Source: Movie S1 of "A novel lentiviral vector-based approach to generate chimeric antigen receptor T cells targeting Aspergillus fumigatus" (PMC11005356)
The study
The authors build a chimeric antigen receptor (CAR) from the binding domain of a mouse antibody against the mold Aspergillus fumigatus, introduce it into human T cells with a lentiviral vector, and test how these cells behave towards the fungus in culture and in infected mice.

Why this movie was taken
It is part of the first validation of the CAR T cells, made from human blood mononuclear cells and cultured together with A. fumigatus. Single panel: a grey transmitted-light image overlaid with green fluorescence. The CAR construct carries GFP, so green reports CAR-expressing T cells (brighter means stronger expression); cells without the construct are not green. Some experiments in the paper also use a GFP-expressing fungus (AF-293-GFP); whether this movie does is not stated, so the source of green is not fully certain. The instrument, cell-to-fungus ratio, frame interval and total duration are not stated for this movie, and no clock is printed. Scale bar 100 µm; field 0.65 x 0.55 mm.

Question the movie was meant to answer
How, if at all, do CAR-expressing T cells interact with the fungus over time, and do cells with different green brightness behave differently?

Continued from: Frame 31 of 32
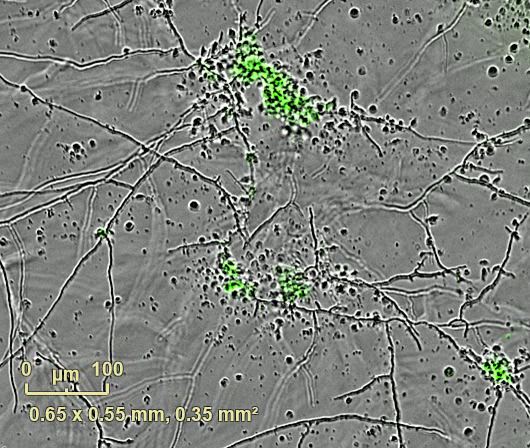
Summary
A CAR T cell carries an antibody-derived receptor that should bind *Aspergillus* directly; the fungus grows by extending and branching hyphal tips. In frames 1–9, T cells crawled and formed mobile clusters, several with GFP-positive cores; clusters probably fused (frame 5), and others dispersed or left, while dispersed cells thinned steadily. The first probable filament appeared in frame 10, and by frame 13 filaments were growing out of a T-cell aggregate, so fungus was probably hidden inside. In frame 14 a large, bright GFP-positive cluster appeared at a site where a rosette had persisted, and hyphae emerged there too. Hyphae extended about 60 µm per frame by frame 17 and up to about 110 µm by frame 22. In frames 21–24, the fungus branched into a mycelium and grew past the clusters. From frame 25, most interior tips slowed and then nearly stopped, bare or crowded alike, while some marginal tips kept growing. Through frame 31, GFP-positive cells stayed on hyphae while their clusters stretched, tightened and loosened. No hypha visibly broke. Frame intervals are not stated, so durations are unknown.

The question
The movie answers this partly. It shows lasting association: one GFP spot kept its place on a hypha from frame 20 to 31, and GFP-positive clusters stayed on hyphae over similar spans, while most dispersed cells lack detectable GFP. This enrichment suggests that CAR expression favours retention. However, early clusters formed with or without GFP (frames 2–9), a bright cluster without visible hyphae travelled up to about 180 µm per frame (frames 14–17), and many GFP-negative cells also touched hyphae (frames 21–27). So bright GFP alone does not anchor cells, and contact does not require detectable expression. Cells were too crowded to compare bright and dim ones individually. Containment was not seen: hyphae grew through contact (frames 17–26), and later arrest was not selective. Intact outlines do not exclude damage: human γδ T cells lowered hyphal viability in assays [PMC10986472], which this movie does not measure. Without CAR-negative or fungus-only controls, and with fungal GFP not excluded, CAR-specific binding and killing remain unproven.

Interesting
First, most interior hyphae nearly stopped while marginal ones grew (frames 25–31). Exceptions argue against contact arrest: a T-cell-lined hypha advanced until it met another (frames 25–27). A bare lateral also kept growing (frames 30–31). Local nutrient or oxygen depletion is likely, though secreted T-cell products could contribute. I am confident of the pattern, not the cause. Fungus-only cultures, medium replacement and conditioned medium would separate these.

Second, dispersed T cells thinned from the start: cell-sized bodies fell from about 1,100 in frame 1 to 590 in frame 9 and 240 in frame 17, while smaller bodies stayed near 400–580 and so became a larger share. About half the loss preceded any visible hypha. Migration, drift, gathering into clusters or death could explain it; gliotoxin, which inhibits host immune responses [PMC7018655], is one guess. The thinning is clear; death is not shown. Viability dyes, wider fields and a gliotoxin-deficient strain would test it.

Third, at the left-hand hyphal fork, a small group of cells (frame 24) was reduced to one compact GFP-positive spot (frame 31). CAR-negative cells may have detached while a CAR T cell remained. Confidence is low: it is one site, and fungal GFP is possible. A separate T-cell dye, a non-binding CAR control and dwell times sorted by GFP level would test it.

